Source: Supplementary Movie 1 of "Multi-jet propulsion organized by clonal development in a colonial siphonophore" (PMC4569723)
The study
The authors film whole colonies of Nanomia bijuga, collected at Friday Harbor, and measure how the genetically identical jet-producing members (nectophores) contribute to propulsion and manoeuvring.

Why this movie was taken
It is a basic example of one swimming mode of an intact, untreated colony. Single greyscale panel, apparently the bright-field collimated-light method; no fluorescent marker, grey level only shows how light passes through the animal. The propulsive part, the nectosome, carries nectophores in one plane on either side of a central axis, with the pneumatophore float and budding zone at its anterior end. Each nectophore has a fluid-filled interior (nectosac) and a velar opening through which water is jetted. Behind it trails the siphosome, with feeding and reproductive members. The paper's videos were recorded at 1,000 frames per second; the time step between frames of this file is not stated. No printed clock or scale bar; nectosomes in the study were under 2 cm long.

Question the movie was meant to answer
How does the colony move, and when and how much do the individual nectophores contract relative to one another?

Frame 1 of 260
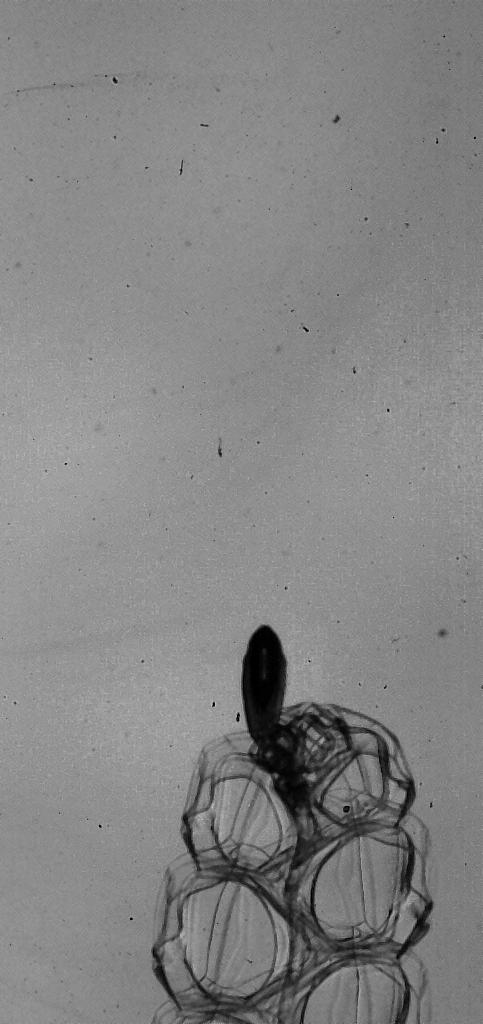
This is the front of a *Nanomia* colony, whose genetically identical nectophores share one stem and work as separate jets. The gas-filled pneumatophore scatters light and so looks nearly opaque. Just behind it, the budding zone makes new nectophores, so the youngest sit nearest the float: a small, folded bud lies against its base, and the nectosacs enlarge down the two rows. From other work, each nectophore jets when the circular muscle lining its nectosac contracts and drives water out through the velum. Elastic mesoglea then springs back and refills it. Nerves in the stem and conducting epithelia can recruit the nectophores together or separately, and velar muscle can redirect the jets. The movie will therefore test whether these units fire together or in sequence, how strongly each contracts, and which way the colony moves.

For now the nectophores appear relaxed and filled. The larger nectosacs are broad and rounded, with no obvious narrowing that would mark a contraction in progress, and both rows look alike. The smaller, angular cavity nearest the bud probably reflects youth rather than contraction. The colony may be resting or between pulses; one frame cannot separate these or show movement. The posterior nectosome and siphosome lie out of view, so their state is unknown.

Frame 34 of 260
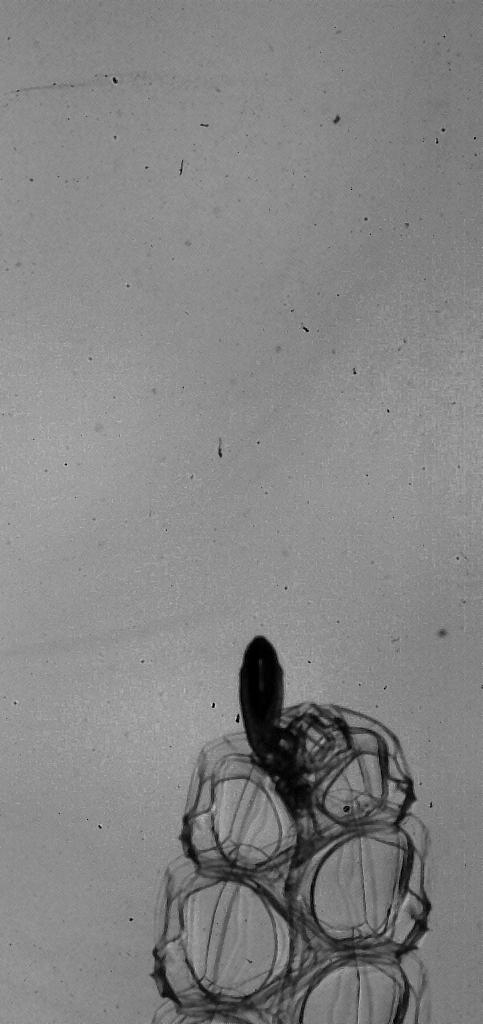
The colony has begun to act before it visibly moves: its stem muscle is probably shortening at the front end. The pneumatophore holds still for about the first half of the interval, then draws back at a quickening pace toward the budding zone and tilts slightly, its base bending into the tissue beside the bud. The neighbouring bud and nectophores stay in place, so this is local retraction rather than the colony drifting. In *Nanomia*, contractions of the nectosome are known to be accompanied by contraction of the stem's longitudinal muscle, including fast twitches set off by nerve impulses [PMC13327542]; which nerve pathway acted here cannot be seen.

About ten frames after the float starts to draw back, the velar openings begin to darken, crumple and push outward on both sides. The second, larger nectophore of each row goes first and the youngest of each row follows two or three frames later, while the two rows keep step. This probably marks the onset of contraction, spreading very quickly forward or reaching larger bells slightly sooner. The nectosacs remain almost fully filled, and the colony has not advanced, so any jetting has barely started.

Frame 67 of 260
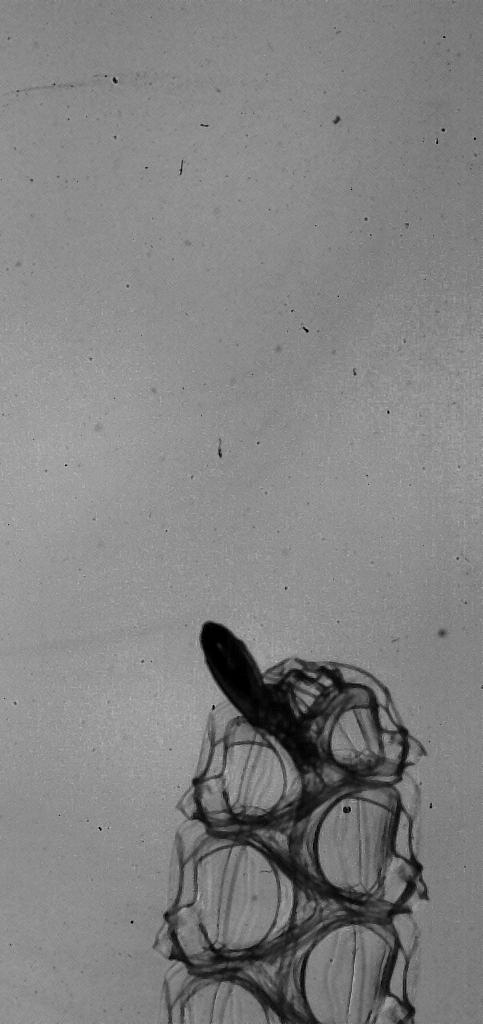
The colony has started a power stroke, with both rows of nectophores contracting together and driving the nectosome forward. On both sides the nectosacs become smaller or narrower, clearest in the front pair, while pointed folds push out and backward at their openings early in the interval. These are probably vela everted by the outflow into nozzles, sending water outward and rearward. The two rows stay in step, and the lead of the second pair at onset, only two or three frames, is small beside the stroke already completed. Even the youngest functional nectophore joins in; the bud ahead of it shows no pumping.

The bud and nectophores advance slowly at first, then faster, so thrust still exceeds drag. The path is nearly straight, as expected if lateral forces from the two rows roughly cancel, although the jets themselves are not visible.

The pneumatophore tip barely advances as its base is carried forward, so the float tips sideways by about 30 degrees. Drag on a flexible attachment could explain this, with continuing stem contraction probably adding to it.

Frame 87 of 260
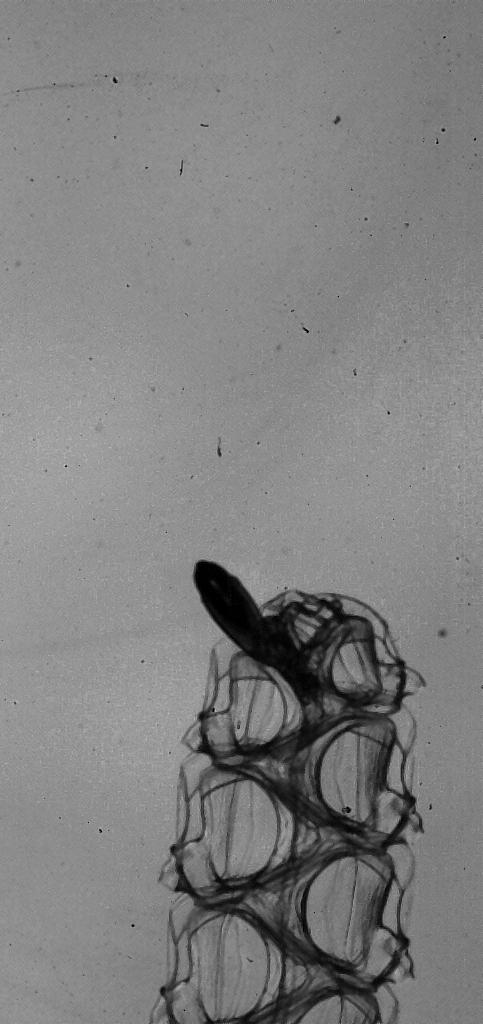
The colony is still in the same power stroke, and it is now clearly gaining speed. The bud and nectophores advance faster late in the interval than at its start, so synchronous jetting still outweighs drag. Nectosacs in both rows narrow further, most clearly in the front pair and the next one of the row beside the bud, where the outer wall looks flattened and darkly streaked. The streaks are probably the muscular lining bunching as its circular fibres shorten. No nectosac is refilling yet, and the pointed folds at the openings remain turned outward, consistent with continued outflow.

More posterior nectophores entering view have similarly everted openings, extending the evidence for shared recruitment further down the nectosome. A rapidly conducted signal along the stem could explain this, but the frames show only its outcome.

The float now travels with the colony but covers only about nine-tenths of the bud's distance and tips another 6 degrees sideways. Its flexible attachment is therefore still bending, probably because drag on the float grows with speed.

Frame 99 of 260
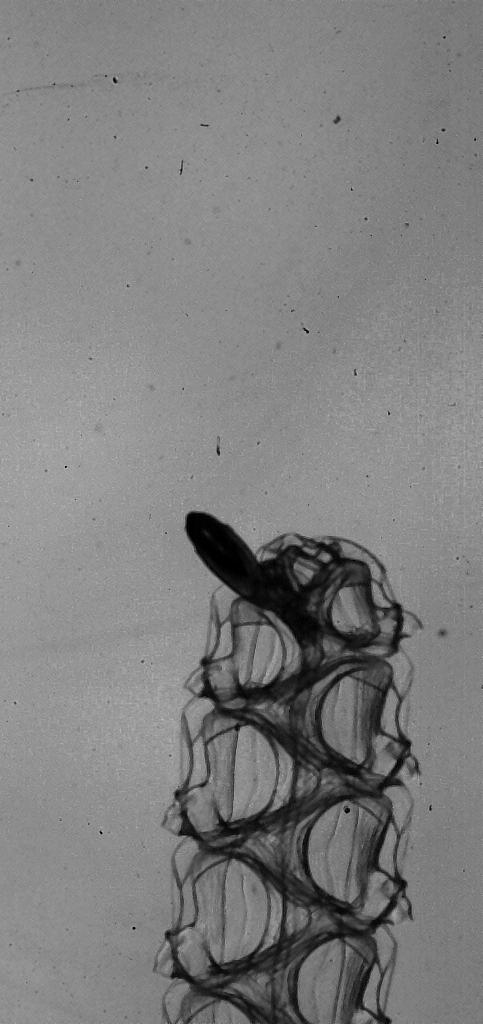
The colony is still accelerating in its power stroke: the bud and nectophores travel about a fifth faster at the end of the interval than at its start, with little sign of tapering. Thrust from the shared jets therefore still clearly exceeds drag, even as drag climbs with speed.

The nectosacs keep emptying together at the same steady pace as before. In both rows the outer walls draw inward, somewhat faster in the row beside the bud, and dark bands of probably bunched lining broaden along them. The openings stay everted as short tubes, and no sac is re-expanding. The next posterior nectophore coming into view beside the bud's row shows the same banded wall, so shared recruitment extends at least that far. The path is still straight, so sideways forces roughly cancel despite the difference between rows.

The float covers less distance than the bud and tilts another 6 degrees sideways. Its attachment is still bending, probably under drag, though continued stem contraction could contribute.

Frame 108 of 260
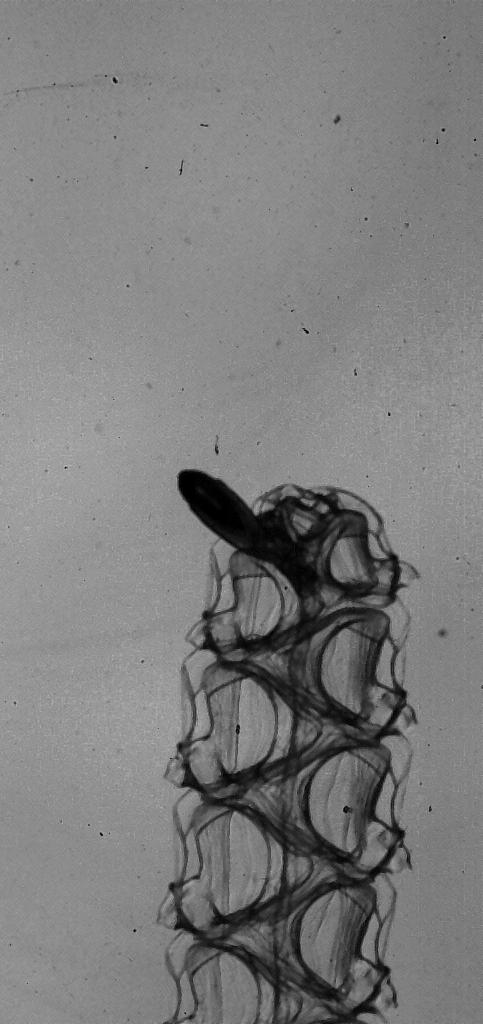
The colony is still being driven faster by its shared stroke: its speed rises by about a tenth over this short interval. The gain is beginning to taper, so drag is probably catching up with thrust, but thrust still exceeds it.

The nectosacs are emptying at an undiminished pace. All visible sacs narrow a little further in so few frames, those beside the bud rather faster than those opposite, with lengthwise streaks persisting in their walls, as expected if circular muscle is folding the lining. Each sac still holds much of its outline, so the muscle has plenty of shortening left. The openings remain everted in both rows and no sac is refilling. A further nectophore entering beside the float has the same contracted form, extending the synchrony backward.

The float again advances less than the bud and tips about 5 degrees more, which supports continued bending under drag, though stem contraction is not excluded.

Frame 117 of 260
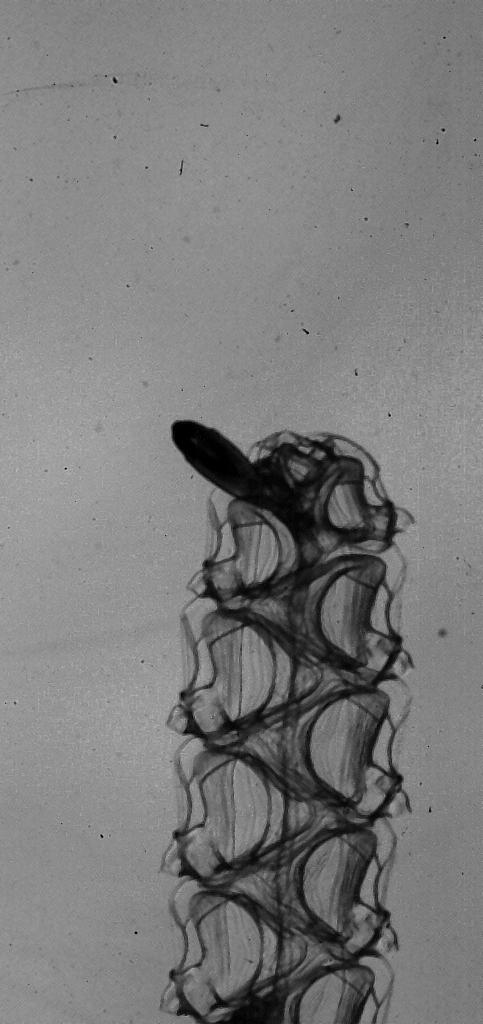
The colony still gains speed on the same shared stroke, though only by about 7%, as the bud and visible nectophores advance together. Their nectosacs keep narrowing at the steady pace seen earlier, the walls stay streaked and the vela remain everted in both rows. The circular muscle is therefore still shortening and still expelling water; the small gain suggests that drag is approaching the thrust. The jets are not visible, so neither force can be measured.

No nectosac is refilling, so elastic recoil of the mesoglea has not yet taken over. Another nectophore appears in the row beside the bud, also streaked, extending the shared contraction backward. The front of the colony also begins to swing gently toward the float side, by about a degree. Opaque tissue now entering along the stem may be the front of the siphosome being towed, but too little shows to identify it.

The float nearly keeps pace, with only slight further tilt, suggesting that its bending under drag is approaching balance with the stiffness of its attachment.

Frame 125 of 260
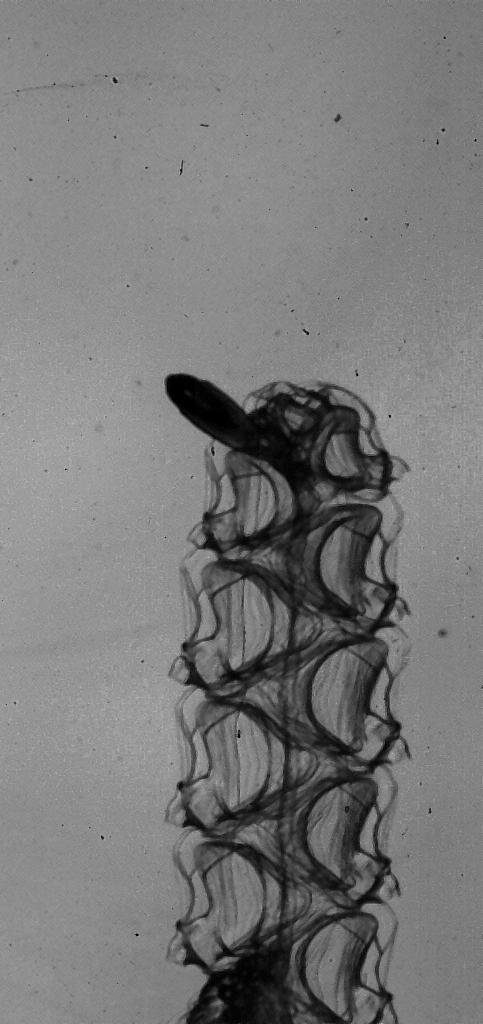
The colony is still jetting and close to its top speed on the first shared stroke: it gains only a few percent here, so drag and thrust are now nearly matched. The nectosacs of both rows continue to narrow steadily, faster in the row beside the bud, and keep their streaked walls, so the circular muscle is still shortening. The vela stay everted as pointed cones in front and rear nectophores alike, with no clear shortening, consistent with continued outflow. No sac is re-expanding.

The front of the colony swings toward the float side by about another degree, so sideways forces no longer cancel exactly.

More of the opaque, lumpy tissue now follows the last visible nectophore of the float-side row. This strengthens its identification as the front of the siphosome, with zooids packed closely together, and suggests that nearly all of that row is in view. Every functional nectophore there has the same contracted form, so recruitment probably spans the whole row.

The float nearly keeps pace and its tilt increases by only a degree or two, consistent with drag and attachment stiffness being close to balance.

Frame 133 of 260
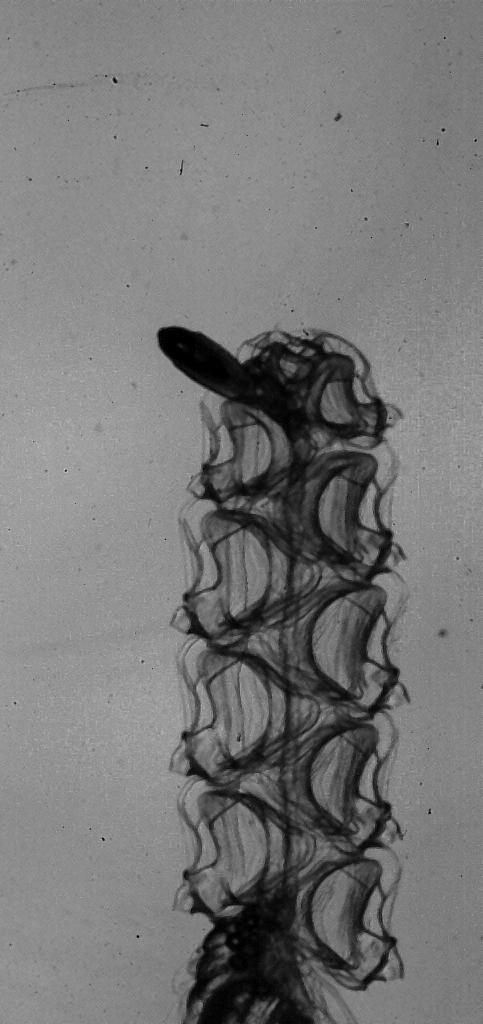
The colony reaches its top speed on the first shared stroke, and the whole nectosome is now in view: four functional nectophores in the float-side row and five in the other, counting the youngest. All nine hold the same contracted form, with streaked, narrowed nectosacs, whatever their age. This strengthens the evidence for one shared command to both rows, although the last nectophores entered too late for their onset to be timed.

Speed now barely changes, so thrust and drag are probably in balance. This is not a passive glide: the nectosacs still narrow at nearly their earlier pace, front and rear alike, and all vela remain everted, so muscle shortening continues to expel water. No sac is re-expanding. The colony also keeps swinging its front toward the float side, by a little over a degree.

The opaque tissue is now more clearly the siphosome, its zooids bunched behind the last nectophores and towed along. That packing may reflect stem shortening, but its starting length was never seen. The float lags slightly, with little change in tilt.

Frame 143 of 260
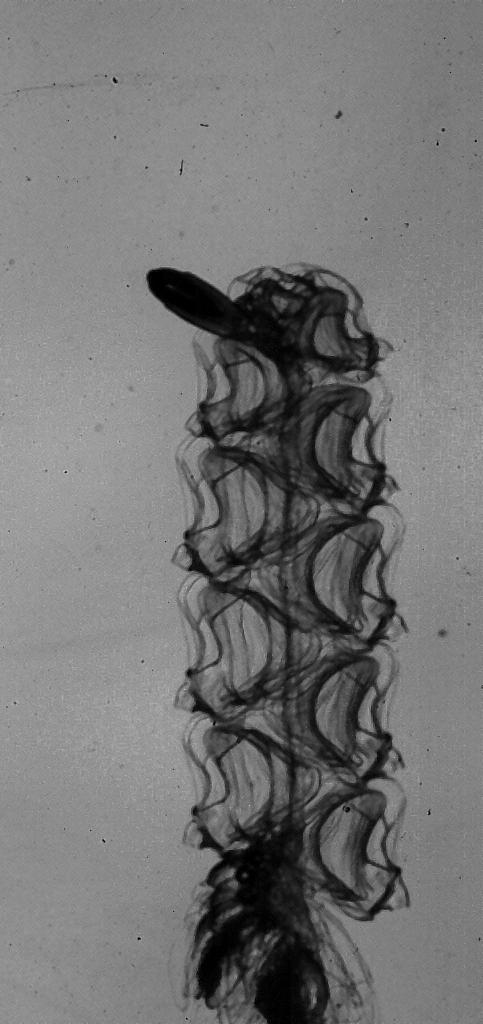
The colony is in the late part of its power stroke and has just begun to lose speed, by about 2%. Its turn toward the float side has become clear: the front end drifts that way while the rear nectophores swing slightly in the opposite direction, rotating the stem's heading by about 1.5 degrees. Forces across the nectosome are therefore not balanced. The row beside the bud is narrowing faster than the row opposite, so greater thrust there could turn the colony this way; drag on the sideways float would do so too, and the frames cannot separate these. This rotation may account for part of the float's apparent lag.

All nine nectophores keep narrowing, only slightly more slowly than before, so the circular muscle is still shortening. No sac is refilling, and the vela of both rows, including the rearmost, remain everted as pointed cones. Falling speed despite continued contraction suggests that outflow from the smaller sacs no longer matches drag.

More of the siphosome follows: its dense zooids stay bunched behind the nectophores, with thin, pale parts, perhaps bracts or tentacles, streaming back in the tow.

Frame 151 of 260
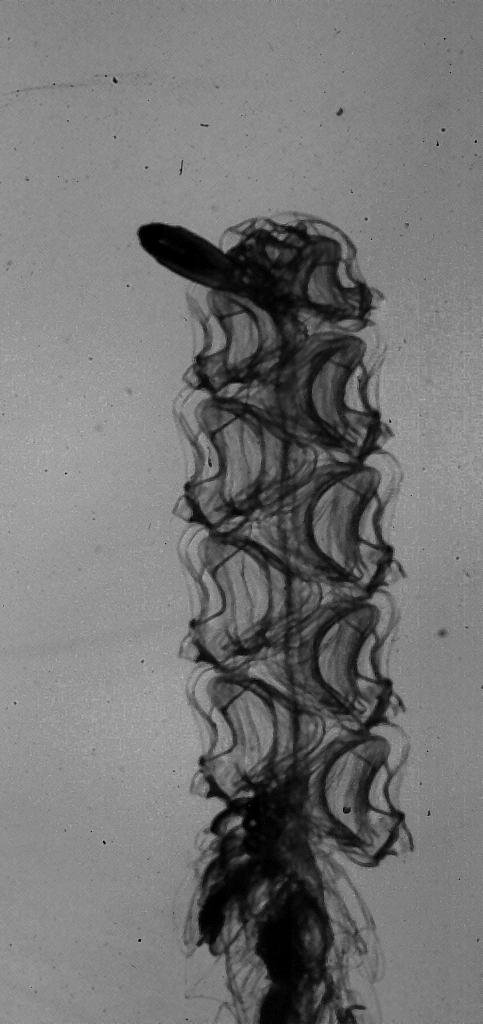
The colony is still finishing its first shared stroke while slowing by about 4%, and it keeps turning toward the float side by a little over one degree. A sustained sideways imbalance therefore persists. Drag on the tilted float and unequal output from the rows both remain possible causes; the row beside the bud has been narrowing more than the row opposite, which would push the front the way it is turning.

All nine nectophores still narrow, and their vela remain everted, so water is probably still leaving. The narrowing is fading first at the front: sacs there now close more slowly than those toward the rear. Weakening outflow and momentum together carry the colony. No nectosac is re-expanding, so refilling has not begun.

The float advances slightly less than the bud without an obvious change in tilt relative to the stem; the colony's rotation could account for part of that difference. The siphosome follows almost in step with the rear nectophores, its zooids still bunched and its pale, thin parts trailing, so the stem is transmitting the tow without visibly stretching.

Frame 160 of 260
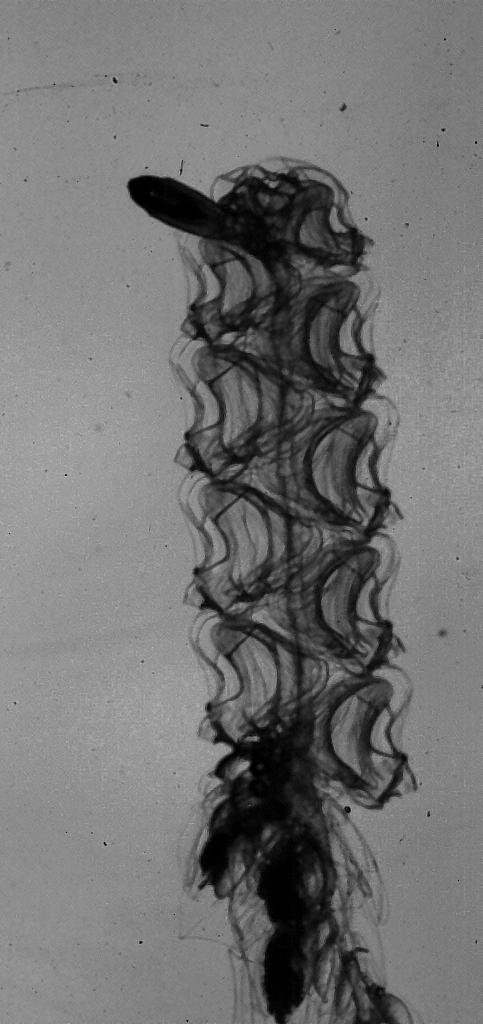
The colony is in the last weak part of its first shared stroke, losing about 6% of its speed, and its slow turn toward the float side continues by about 1.5 degrees. The front swings toward the float more than the rearmost nectophores swing the other way, so the pivot lies just behind the middle of the nectosome. A sideways force near the front, such as drag on the float, would fit, as would the towed siphosome steadying the rear. Travel along the new heading also shifts the whole colony toward the float, so this does not exclude unequal thrust between the rows.

All nine nectosacs are still narrowing, but more slowly, and the front ones only about half as fast as those behind. The front vela look narrower yet still point outward, and the rear vela of both rows remain full cones. Outflow is therefore probably weakening, first at the front, while the rear bells still contribute. No sac is refilling, so muscle relaxation is not yet evident.

The float's small lag is largely explained by the rotation. The siphosome follows nearly in step, its zooids still bunched.

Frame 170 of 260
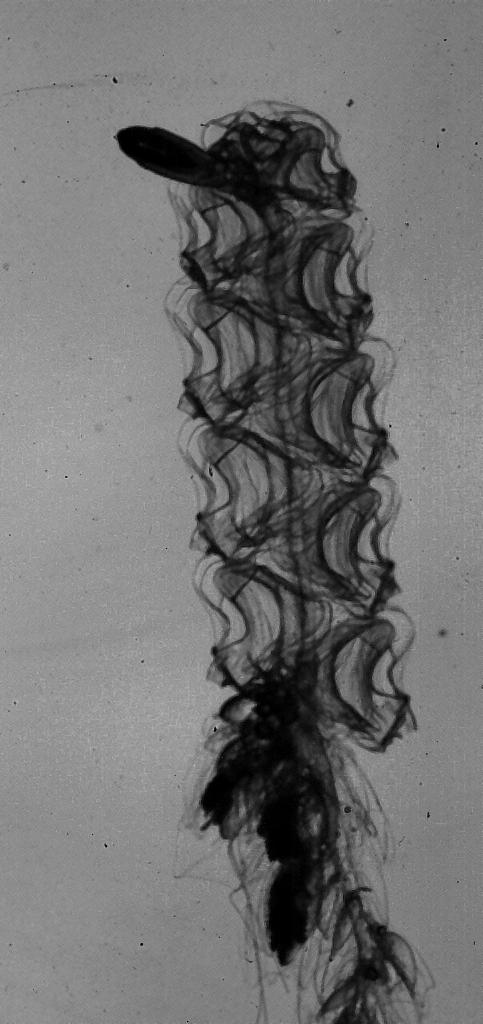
The colony's jets appear to be shutting off, beginning at the front. The velum of the front float-side nectophore loses its everted point soon after mid-interval and folds into a dark flap across its opening. The youngest functional nectophore on the bud side and the next one behind it collapse within a frame or two of this. The other vela remain everted, although the one second from the rear on the bud side is blunting by the end.

Outflow from these front units has therefore probably stopped, and pressure across the velum may be reversing as muscle relaxes and mesoglea starts to recoil. Narrowing has halted in the front nectosacs while the rear ones still close slightly, so refilling is only about to begin. Recruitment was nearly synchronous, but the end of the stroke is more staggered; smaller cavities may finish first, or the muscle there may relax sooner.

The nectosome and siphosome still advance together but lose about 8% of their speed, so momentum and the remaining rear jets no longer match drag. The turn continues by about 1.5 degrees, with the float's tilt unchanged relative to the stem.

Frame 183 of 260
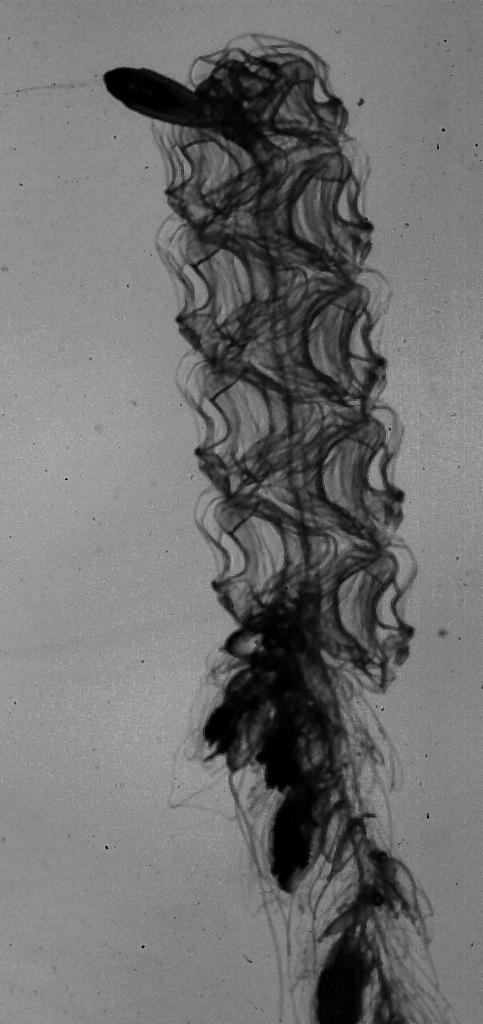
The colony is passing from jetting to refilling. At the front float-side nectophore, the dark flap opens almost at once into a loose mesh drawn into the bell mouth. The second one in that row repeats this later, its pointed velum collapsing into a flap around mid-interval and then folding inward. By the end, vela in both rows, including the rearmost nectophores, have lost their points and look folded or crumpled. This supports my earlier suggestion of pressure reversal: as circular muscle relaxes, recoiling mesoglea probably lowers nectosac pressure and draws the flexible velum inward with the water.

Refilling has only just begun. Nectosacs widen first in the front half and in the row beside the bud, then in the rest, but all remain streaked. The order of collapse is not a simple front-to-rear wave: the third nectophore of each row gives way last, just after the rearmost ones. All follow the front within roughly a tenth of the stroke's length, so relaxation is staggered but brief.

The colony still glides forward, now probably mostly on momentum, but it loses about a tenth of its speed, and its turn toward the float side continues by nearly two degrees. The siphosome zooids behind the first cluster move up slightly more than the rear nectophores, as inertia could produce while the nectosome slows.

